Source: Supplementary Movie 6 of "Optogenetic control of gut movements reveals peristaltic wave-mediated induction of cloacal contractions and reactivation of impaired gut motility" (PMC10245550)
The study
The authors film guts dissected from embryonic day 12 chicken embryos and test how movements of the hindgut and the cloaca (the posterior opening of the gut) are related, using light-activated channels expressed in gut muscle, surgical isolation and drugs.

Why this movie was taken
It tests the role of gap junctions in the isolated cloaca. The cloaca is cut from the hindgut and filmed in a dish of warmed medium (38.5°C) for 10 min, rested for 10 min, then filmed again for 10 min in medium with 100 µM carbenoxolone (CBX, a gap junction inhibitor) or with water as control. The images are greyscale; no fluorescent marker or light stimulation is described for this movie. Images were taken at 2 per second. Title cards name the sections, the first being "Before (None)"; a clock shows min:sec. The order of later sections, and whether the clock restarts in each, is unsure. No scale is given.

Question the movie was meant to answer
Does the movement of the isolated cloaca differ before and after adding CBX or water, and if so in number, strength or timing?

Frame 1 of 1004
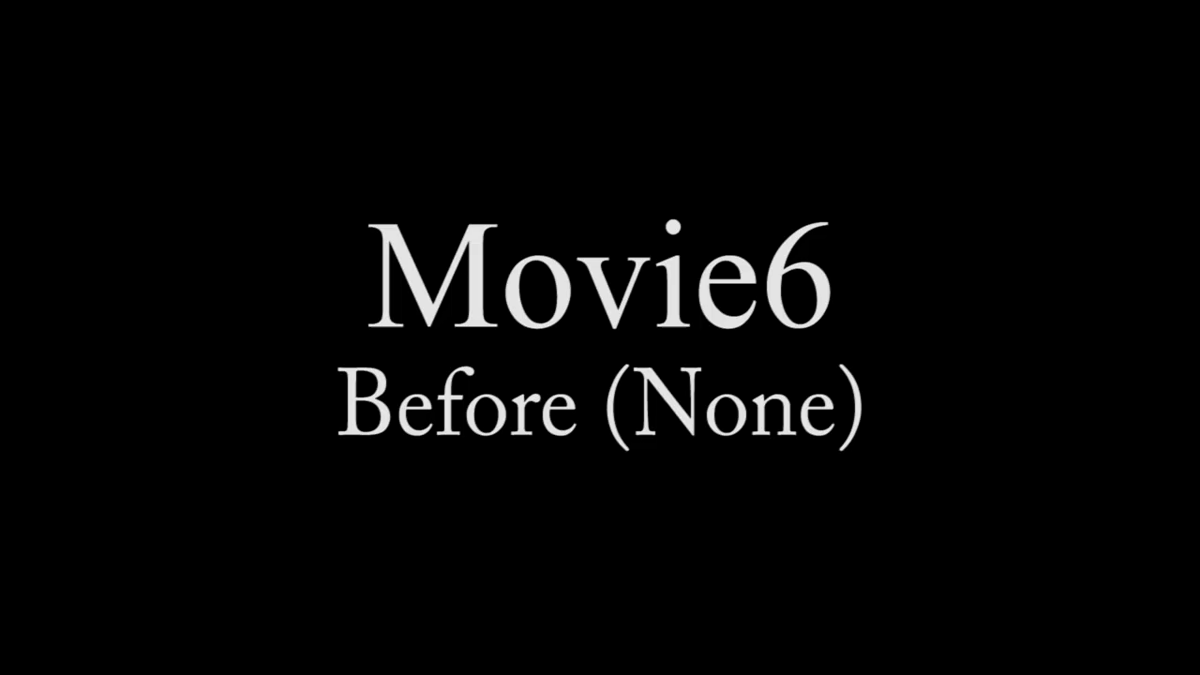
The system is the cloaca of an embryonic day 12 chick, the muscular chamber at the end of the gut, here cut away from the hindgut so that it receives no contraction wave or nerve signal through that connection. Its wall has an epithelial lining, mesenchyme, smooth muscle and probably enteric neurons. In smooth muscle generally, a rise in calcium drives actomyosin to shorten the cell, and gap junctions built from connexins can pass current and small molecules between neighbours, so that many cells contract together. In embryonic chick gut, other work shows that early contractions can arise in the muscle without nerve input; whether pacemaker cells such as interstitial cells of Cajal contribute in the cloaca is not something this movie can show.

The experiment asks whether the isolated cloaca depends on this coupling. If it does, CBX might make contractions fewer, weaker or poorly coordinated, while water should show what handling and time alone do. CBX also has effects beyond gap junctions, including on some calcium channels, so a loss of movement would not by itself prove lost coupling.

No tissue is visible yet: the card "Before (None)" announces the untreated baseline, so the cloaca's activity is still unknown.

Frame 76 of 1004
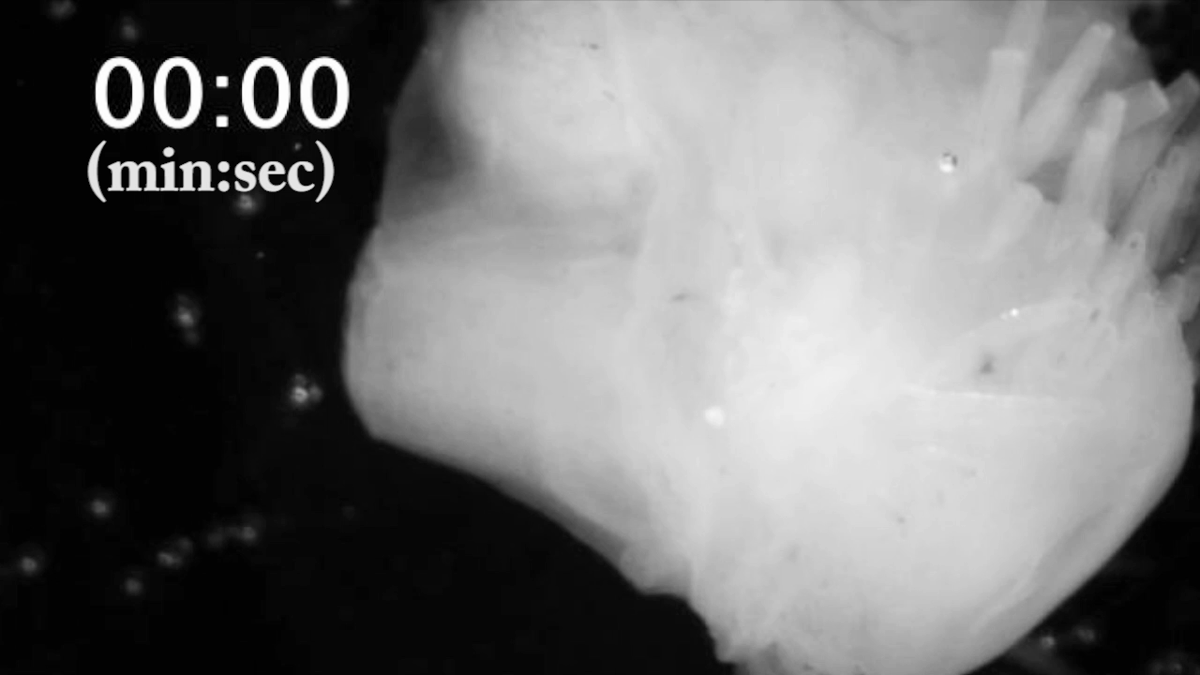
The cloaca is now in view at the start of the untreated baseline, a thick-walled, opaque mass seen by scattered light. A single time point gives its resting shape but not yet whether its muscle is contracting.

The explant seems to hold more than the bare chamber. The slender, finger-like projections along one side are most likely feather germs, which at this age grow out as epidermal tubes around a mesenchymal core, so some tail or vent skin was left on. The blunt, smooth lobe on the opposite side is probably part of the cloacal wall or its cut end toward the hindgut, though I can't tell which.

This widens the earlier picture of a wall with only smooth muscle: striated vent or tail muscle may also be present. Shortening of the wall itself would point to cloacal muscle, whereas the feather germs moving along with it could simply be passive pulling.

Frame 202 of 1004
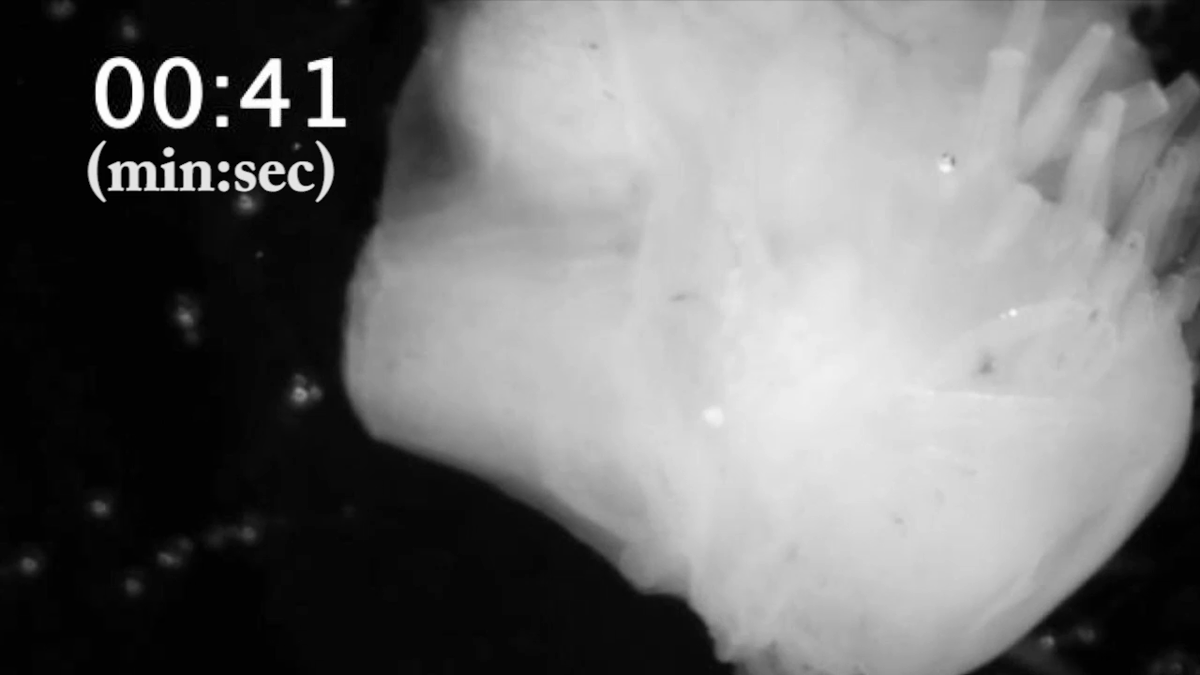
The isolated cloaca is quiet through the first 41 s of baseline. The blunt lobe keeps its outline, the fold beside it neither deepens nor opens, and the feather germs hold their angle. Surface marks on the feather-bearing side shift by a hair while debris in the dish stays put. That is too little to call a contraction, and slow settling or very weak muscle tone would explain it equally well.

The muscle is therefore either resting between contractions or shortening too weakly to deform this thick wall; a twitch of a few seconds could also slip between the moments compared. Gut smooth muscle generally contracts in episodes separated by rest, while calcium is pumped back out of the cytoplasm, so a pause of this length does not show that losing the hindgut has silenced the cloaca. It does set a steady resting shape against which any later shortening, before or after CBX or water, can be judged.

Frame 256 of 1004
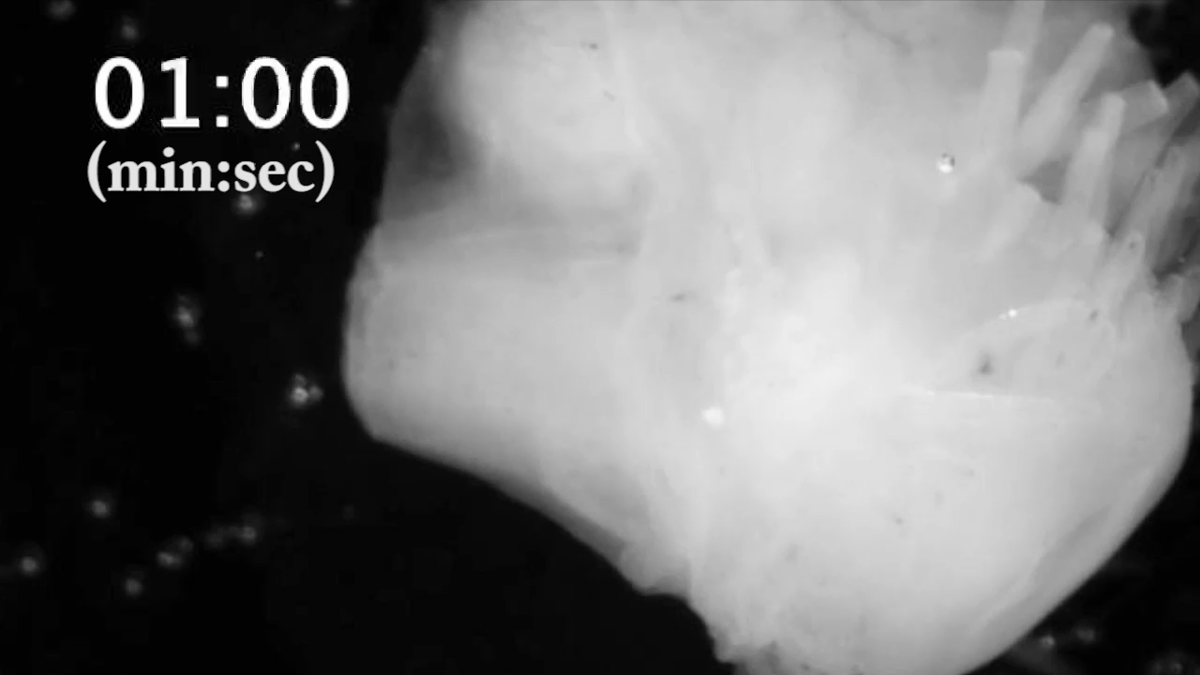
The isolated cloaca stays quiet up to one minute of baseline. The blunt lobe keeps its outline, the feather germs hold their angle, and the wall between them neither shortens nor bulges. Shading in the fold and the thin hollow beside the lobe varies slightly, but it does so back and forth without the edges moving, so it is no evidence of muscle shortening.

With moments only about three seconds apart and still no displacement, a slow, sustained contraction across this stretch is unlikely, though a very brief twitch or shortening deep inside the opaque wall could still be missed. The muscle is probably between contractions, with calcium too low to drive visible actomyosin shortening. Lost drive from the hindgut or the effects of dissection could also lengthen the pause. Because no drug is present yet, a similar minute of stillness after CBX would not by itself show that gap junctions had been blocked.

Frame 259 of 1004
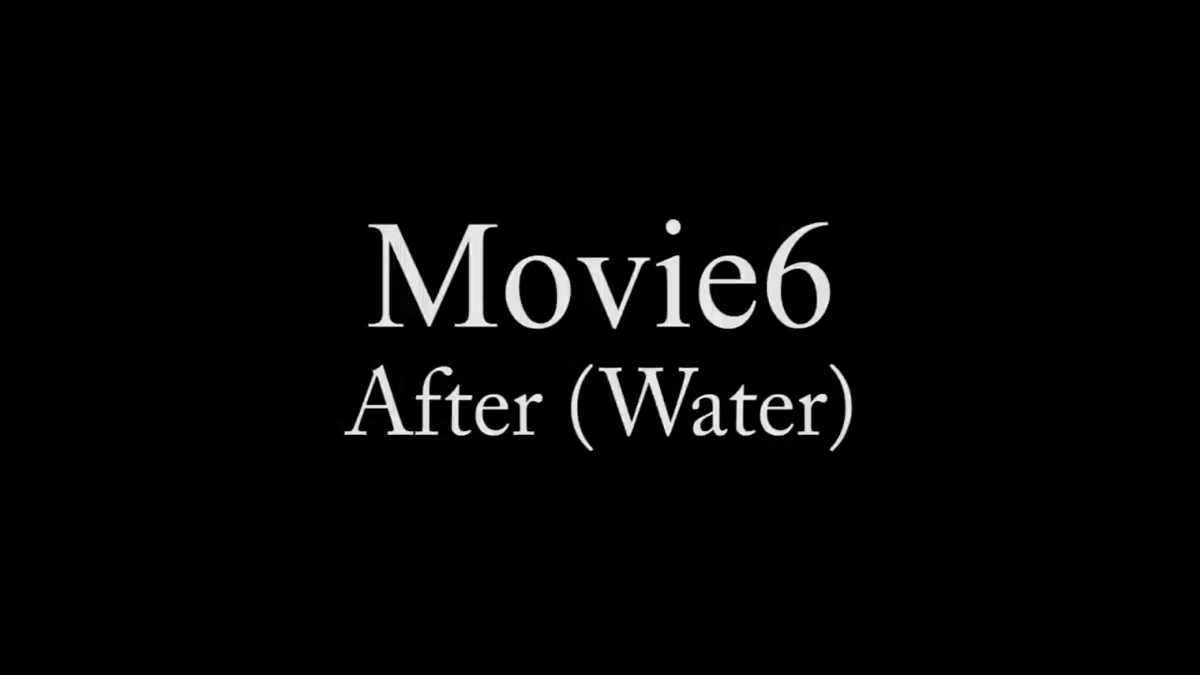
The cloaca is out of view, and the card "After (Water)" moves the experiment to its vehicle control, so no muscle activity can be read here. The baseline shown ends at about one minute, a short excerpt of the 10 min recorded. No clear contraction was caught in the moments compared, which says little about how often this cloaca contracts.

That baseline most likely pairs with water in the same explant, so my earlier comparison with CBX would be between different cloacas unless the later sections show otherwise. Water should leave the gap junctions working. Any change would then probably come from handling, recovery from dissection, limited oxygen or simply time in the dish; slight dilution of the medium could also swell cells and alter stretch-sensitive channels. If contractions appear after water, the muscle could still generate them without the hindgut, and the quiet minute was probably a rest between episodes.

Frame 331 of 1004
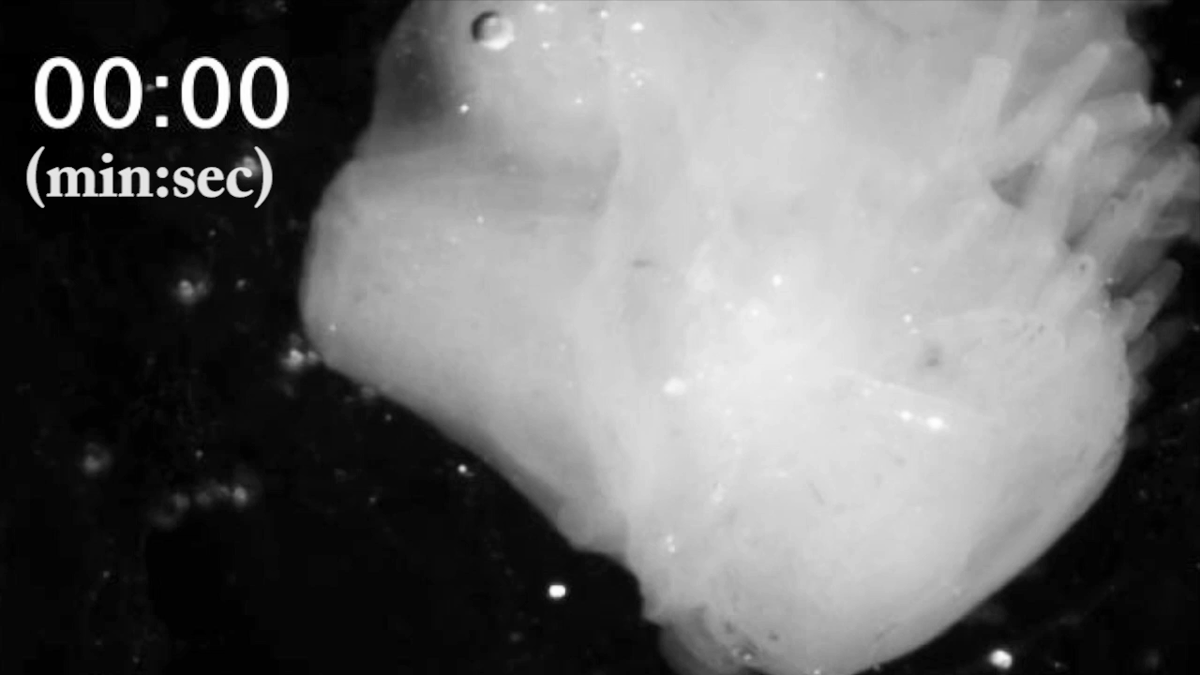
The isolated cloaca is back in view at the start of the water control, and one time point gives only its starting posture, not whether its muscle is contracting. The blunt lobe, the fold beside it and the feather germs on the opposite side match the landmarks of the baseline explant, which supports the pairing of one cloaca before and after water. The clock has restarted at zero, so the rest and the addition of water fall in an unseen gap, and any difference in posture could come from handling as easily as from muscle tone.

The lobe and wall keep smooth, continuous edges, with no sign of gross tissue breakdown, though this cannot show whether the muscle is still excitable. Gap junctions should still be open here, so coupled muscle cells could contract together if some of them fire. What matters next is whether the lobe shortens or the fold closes and then recovers.

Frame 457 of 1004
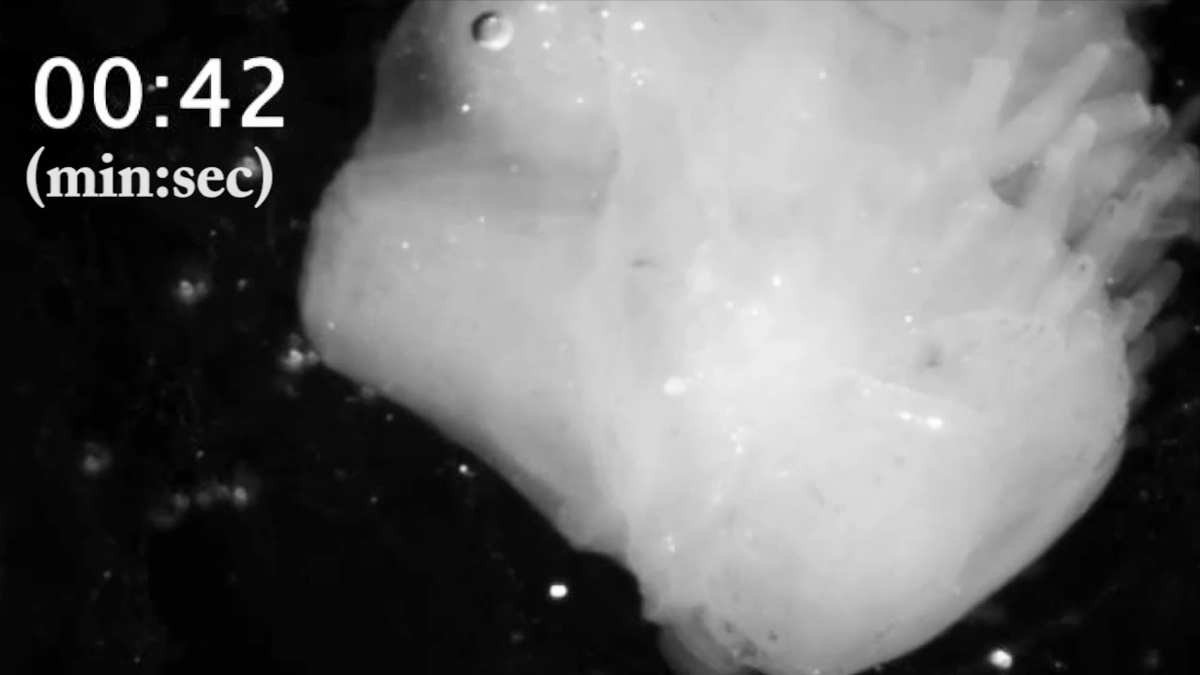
The cloacal muscle contracts weakly three times early in the water section, then falls quiet. The free end of the blunt lobe starts to draw in at about 6 s, is furthest in and roundest at 8 s, partly recoils, draws in again at 13 s, and does so a third time at 23 to 24 s. Each inward move takes only 1 to 2 s, while the return is slower; after the third it takes until about 40 s to reach the starting outline. The largest is roughly 2 to 3% of the lobe's length, and debris in the dish stays put.

Fast shortening with slow recoil, repeated at one place, fits muscle contraction better than a current or settling. Calcium probably rose in muscle around the cut end, then was cleared while the wall sprang back, all without hindgut input. The second shortening began before the first had fully relaxed, so the muscle probably fired twice in close succession.

The fold, main mass and feather germs stay put, so the contraction is local and too weak to pull them. Gap junctions should be open here, yet the whole explant is not recruited. The same cloaca was still in its baseline excerpt, so water, handling or simply the time elapsed could have allowed this activity, or the baseline minute fell in a rest.

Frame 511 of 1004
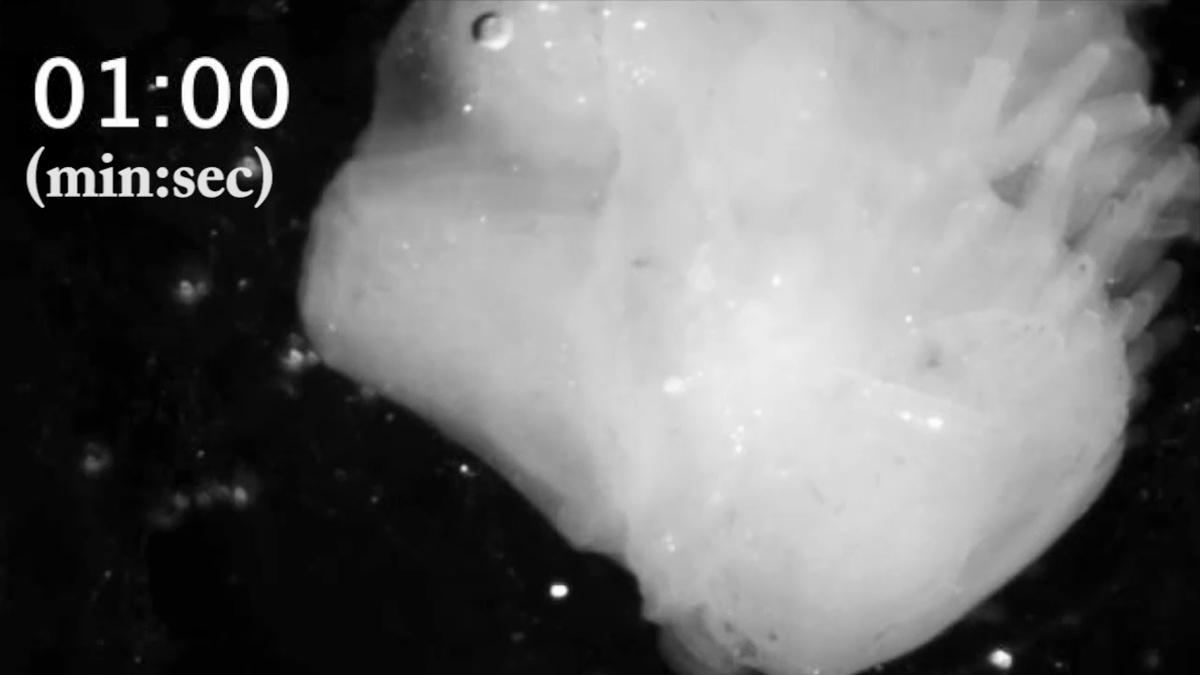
The isolated cloaca stays at rest from 42 s to one minute after water. The lobe's free end keeps its outline against the neighbouring debris, the fold neither closes nor opens, and the feather germs hold their angle, with no twitch in the moments between.

The small shortenings near 8, 13 and 23 to 24 s are not repeated in this stretch, about 35 s after the last of them. The muscle is therefore not on a steady beat; it probably fired as a short cluster and then entered a rest, with calcium low again and the wall fully recoiled. Such clusters could come from a few excitable cells near the cut end, from nerves left in the wall, or from disturbance when the water was added. These frames do not separate them.

This cloaca can shorten without the hindgut, but weakly and irregularly. Its silent baseline minute could simply have been a rest of this kind, so the difference between the two sections does not show that water roused it. A vehicle control with only small, sporadic movement does set a useful scale for judging the size of contractions in CBX.

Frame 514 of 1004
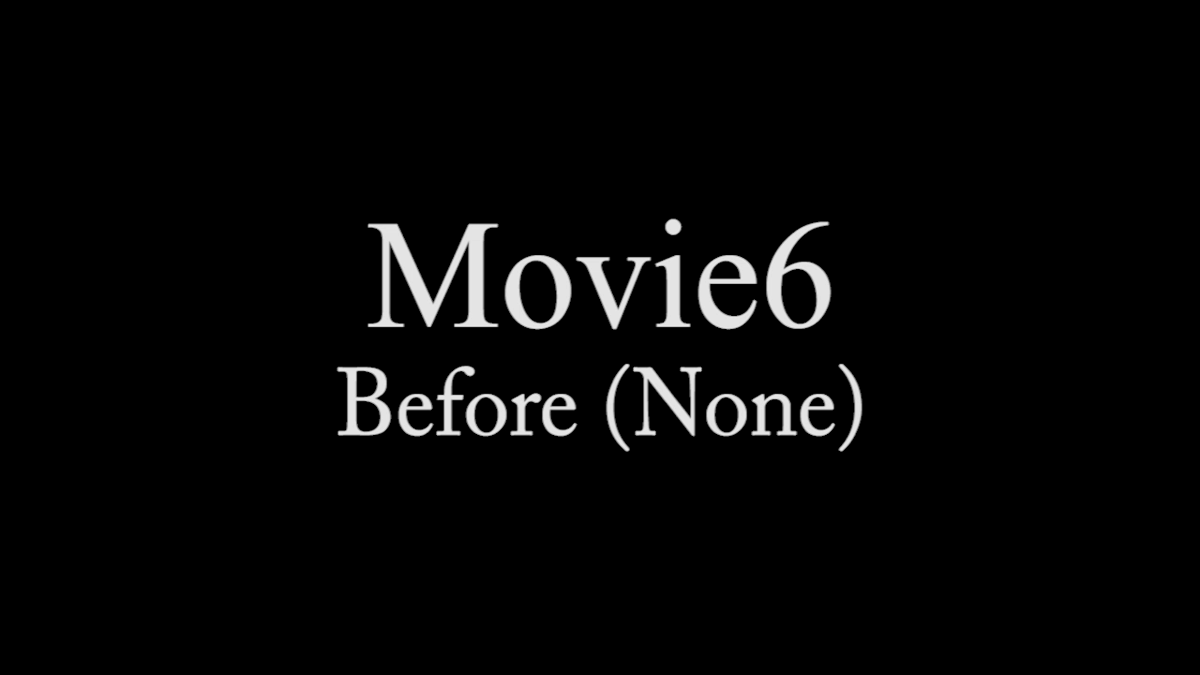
The cloaca is out of view, so this interval shows no muscle activity. The second "Before (None)" card opens a new untreated baseline, most likely for a different cloaca that will later receive CBX. That supports the earlier guess that each cloaca is compared with itself before and after treatment.

Self-pairing matters because cloacas probably differ in how often their muscle fires, depending on exact stage, stretch of the wall and damage at the cut. In this next baseline the gap junctions should be unblocked, so any contraction would arise without hindgut input and could spread through coupled muscle, though nerves left in the wall could also trigger it. The water-treated cloaca gave three weak shortenings at its cut end, so isolation had not silenced it, but in earlier work isolated cloacas lost the strong contractions that follow each hindgut wave (PMC8874353). The useful question is therefore whether this one shows only such weak movement, and whether CBX removes, leaves or strengthens it.

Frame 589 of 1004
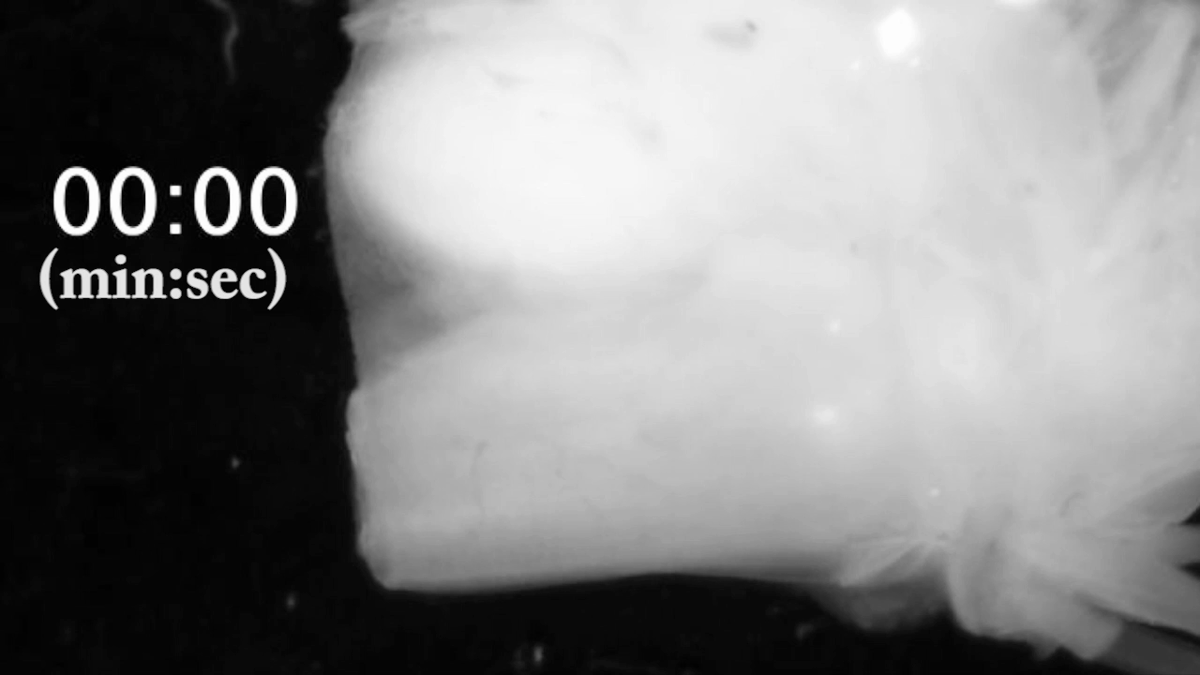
A second cloaca is now in view at the start of its own untreated baseline. Its shape and feather germs differ from those of the water-treated explant, which supports the guess that each explant serves as its own before-and-after pair, but its plan is the same: a rounded body, a thinner zone, and a blunt lobe that ends at a straight edge. A single time point gives only its posture, so whether its muscle is contracting is still unknown.

Feather germs again mark the skin-bearing end near the vent or tail, and the straight opposite edge is probably the surgical cut. The broad lobe ending there is most likely cloacal wall around the opening toward the hindgut. The dense, rounded body beside it scatters light strongly and may be the bursa of Fabricius, which arises as a dorsal pouch of the cloaca around day 5 and is already a hollow vesicle by day 10 (PMC11532080), though a thick part of the cloacal wall would look similar. The translucent zone between them is probably loose connective tissue.

With gap junctions unblocked, coupled muscle could shorten together. Contraction should draw the lobe's cut end in, then let it relax.

